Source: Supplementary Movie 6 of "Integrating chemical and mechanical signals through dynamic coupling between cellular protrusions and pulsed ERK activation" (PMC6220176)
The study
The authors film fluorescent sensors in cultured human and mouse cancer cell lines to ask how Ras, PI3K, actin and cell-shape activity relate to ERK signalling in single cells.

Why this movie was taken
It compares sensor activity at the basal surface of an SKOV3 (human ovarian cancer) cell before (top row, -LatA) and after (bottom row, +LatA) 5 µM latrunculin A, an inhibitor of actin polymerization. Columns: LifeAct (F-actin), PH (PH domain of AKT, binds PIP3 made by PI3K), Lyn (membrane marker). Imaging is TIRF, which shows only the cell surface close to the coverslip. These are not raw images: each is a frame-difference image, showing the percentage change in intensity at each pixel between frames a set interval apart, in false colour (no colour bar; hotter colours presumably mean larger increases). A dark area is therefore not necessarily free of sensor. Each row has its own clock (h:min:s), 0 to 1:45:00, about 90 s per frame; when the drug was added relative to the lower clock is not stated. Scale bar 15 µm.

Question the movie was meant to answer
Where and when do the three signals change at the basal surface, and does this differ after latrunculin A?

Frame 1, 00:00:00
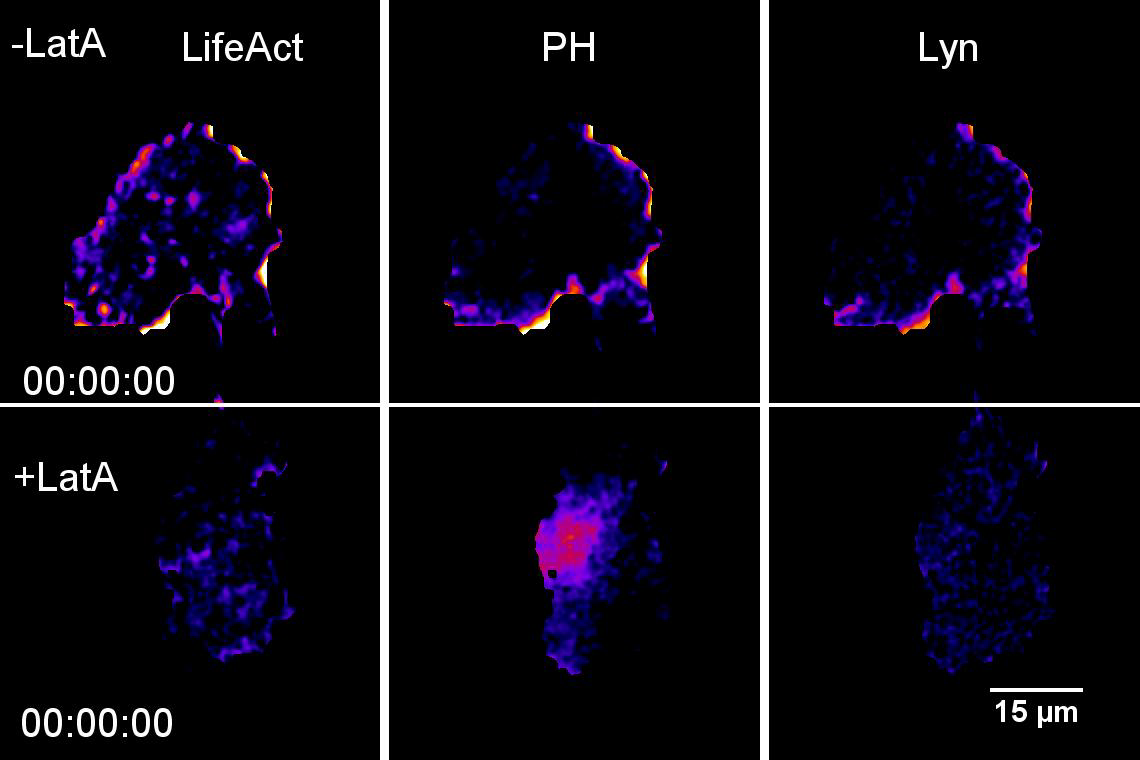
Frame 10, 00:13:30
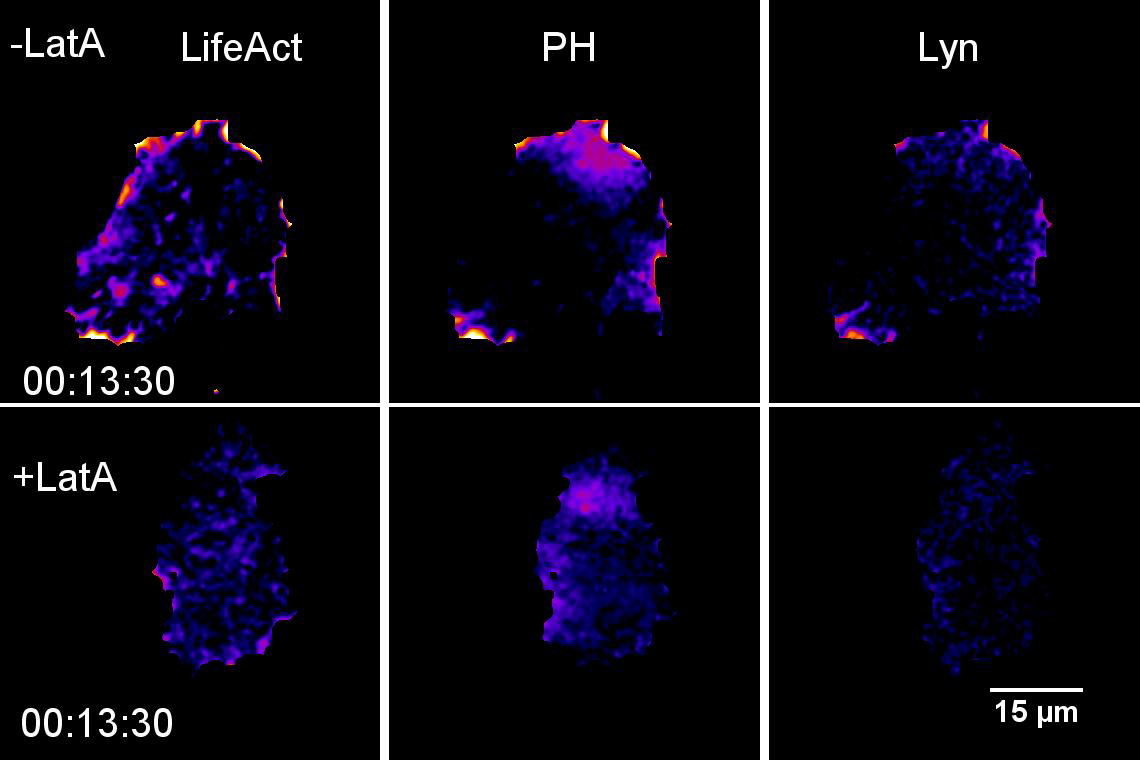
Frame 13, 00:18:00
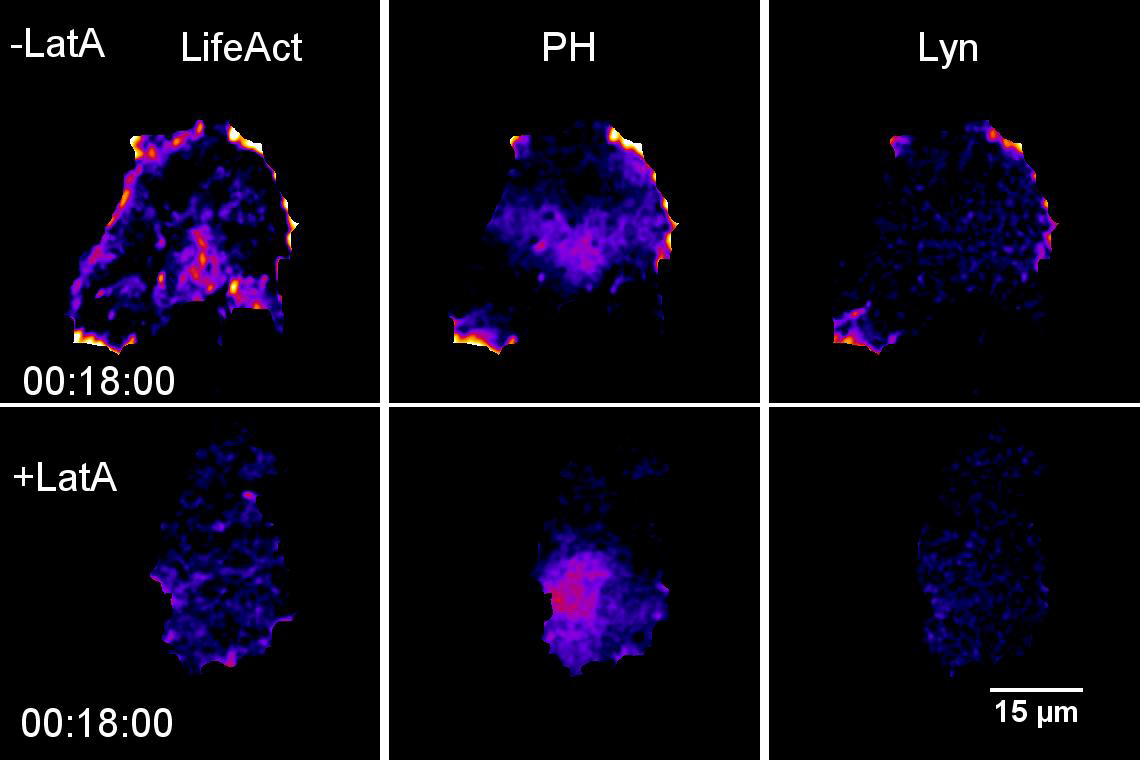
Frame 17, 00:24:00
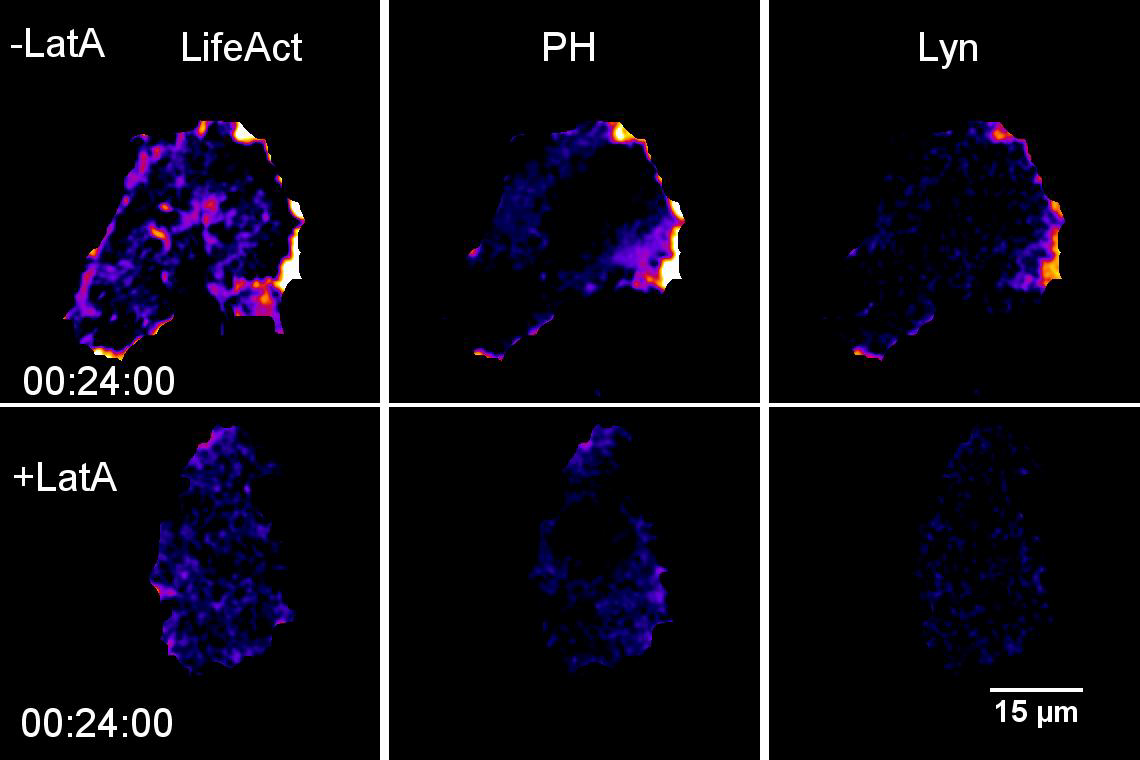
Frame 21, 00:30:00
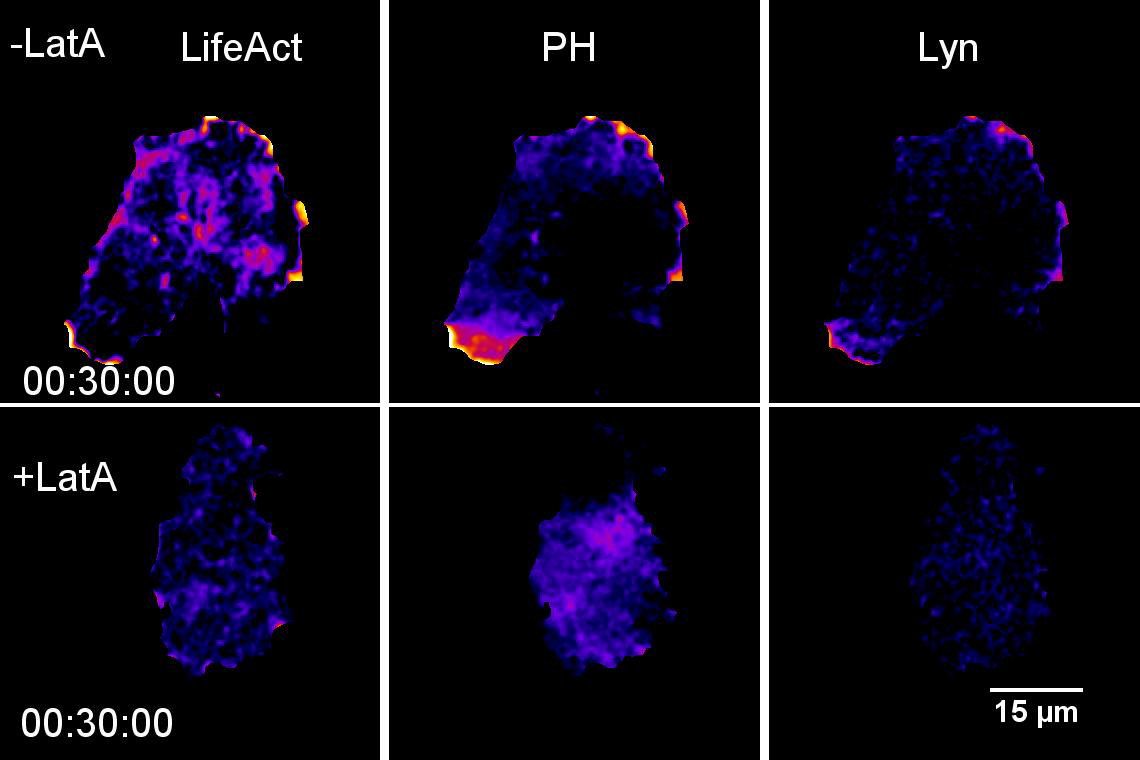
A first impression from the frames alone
The first PI3K 'rounds' in latrunculin may be one wave circulating around a quiet core (re-entry). Seen: PH gain moves from the left flank (0-4.5 min) to the lower right (9 min) and then the lobe, and at 12 min the gain forms a ring around a dark centre. It then runs down the left flank (13.5-15 min), through the lower base (18 min) and toward the far side and lobe (21-24 min). Activity thus visits left, bottom/right, top and left again in order, about 12-15 min per circuit. The notes read this as separate firings after recovery. Established: excitable media can hold rotating waves whose period is set by circuit length and refractoriness. Inference: the cell may hold a transient rotor with little new actin, so no pacemaker is needed. Later activity (lower right, lower left, left flank and lobe at 60-67.5 min) runs the other way, so any rotor is not permanent.

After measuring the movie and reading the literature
PI3K flashes travel without actin; rotation unproven
In one cancer cell treated with an actin blocker, a PI3K sensor signal appears to sweep across the cell base and return to the same flank, but the supposedly quiet centre had just fired strongly, the order of visits is no more rotational than chance, and a membrane marker partly follows the same course.

What counts against the finding comes first. Every test of rotation was negative, the decisive one (raw PH/Lyn ratios at fast sampling, in more LatA cells) cannot be run here, and the Lyn marker follows PH more than the first reading or my own draft allowed.

The reported order is visible, in one pass of one cell. PH gain starts on the left flank, crosses to the right by 9 min, is strongest in the lobe at 12 min, then runs down the left flank to the base at 15-20 min.

The quiet core is wrong. The dark centre at 12 min is where gain had been highest at 3-6 min, and it rises again at 18 min. Its peak is 3.2 times its surroundings; synthetic rotors give 0.35-0.74. Since only increases are displayed, a region that has just fired turns black. Each image also seems to combine about 10-12 min of raw frames, nearly the circuit time proposed.

With the centre freely chosen, the rotation score for frames 1-17 is 0.63; 23% of surrogates exceed it, and synthetic rotors score 1.4-1.5. The untreated row scores as high. Of 20 starting peaks, 3 complete a lap, all within the same early sequence; chance gives 2.9. In the authors' traces the offset between two areas shrinks over the first three events.

Lyn gain correlates with PH (r = 0.93 over the base, frames 1-17) at roughly 15-30% of its size; LifeAct does not, though its alignment was poor. Spectral leak from PH-GFP into Lyn-CFP would be harmless; membrane approach would mean that part of the PH change is not PIP3. This is untested.

I favour two successive waves, from the left flank and then from the lobe after recovery (65%). Lobe gain peaks near the tip before the neck, suggesting a separate start, but a bridge along the right side permits ignition from the body. A drifting singularity leaves one re-entrant turn possible (about 13-15%). Travel and recurrence are seen; excitability, refractoriness and ignition are inferred.

The paper plots the flashes of this cell after LatA (Supplementary Fig. 3c,d) but not their spatial order; Supplementary Figs 1 and 4 and Fig. 4 do not show it either. PIP3 spirals with actin blocked are known in Dictyostelium (PMC8479871). What is left is an unrepeated travelling sequence in one human cell, of low interest.

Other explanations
1. One re-entrant turn with a drifting singularity, 15%. FOR: positive singularity from left flank (frame 9) through centre (10-11) to right edge (12-18); rotation 0.80 in frames 7-23; connecting bridge on the right. AGAINST: the singularity is not circled; surrogates hold equally long-lived ones (9 frames observed, null mean 11.5); lap count equals chance.
2. Part or much of the pattern is membrane approach, focus, illumination or spectral leak of PH-GFP into the Lyn-CFP channel, 12%. FOR: Lyn follows PH in time and space. AGAINST: Lyn is only about 15-30% of PH, its coupling is weak at right and lobe, and LifeAct does not follow (weak, poor alignment). Leak would be harmless to the PH sequence; membrane approach would not. Clipped maps cannot be turned back into PH/Lyn ratios, so this cannot be settled here.
3. Flashes at random places without spread, 5%. AGAINST: coherent left-to-right and lobe-to-base movement.
4. Rotor around a quiet core, 3%. AGAINST: core fires hardest; best score 0.63 (null 95th percentile 0.82, p = 0.23) against 1.41-1.53 for synthetic rotors; 0 second laps; later windows reverse sign.

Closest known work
Nearest: PMC8479871 (opened), actin-inhibited Dictyostelium with PIP3 spiral waves, singularities pinned at the contact perimeter and direction reversals. Same: PIP3 waves with actin blocked. Differs: amoeba with caffeine, whole-membrane imaging, true phase maps.
PMC6432713 (opened): Ras-GTP and PIP3 travelling waves in LatA plus caffeine treated Dictyostelium.
PMC11079865 (opened): simulations; small cells give transient spots, larger ones rotating waves.
PMC6413885 (opened): PH patches persist in LatA; matched passages show no rotation.
Left as new: only a travelling PH sequence, unrepeated, in 1 LatA-treated human carcinoma cell. No paper on rotating PIP3 waves in such cells was found in this open index, which is weak evidence of absence.

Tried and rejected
Rotation about the dark centre, frames 1-17: 0.02, null -0.44 to 0.51. Free choice of centre: 0.63, p = 0.23; positive control synthetic rotors 1.41-1.53, negative control three expanding waves 0.31. Untreated row up to 0.64 in absolute value. Singularities: 11.2 grid hits per frame against 14.9 in surrogates. Lap chains: 3 of 20, chance 2.9. Event count by 3D connection depends on threshold, so no independent count is claimed. My first draft said that Lyn does not follow PH; measured, it does, and that statement is withdrawn. A check failed (array size) and was rerun as a check. Cannot be run: raw PH/Lyn ratio, faster sampling, more LatA cells. Surrogates come from already rectified data, and one turn in 17 frames has little statistical weight.

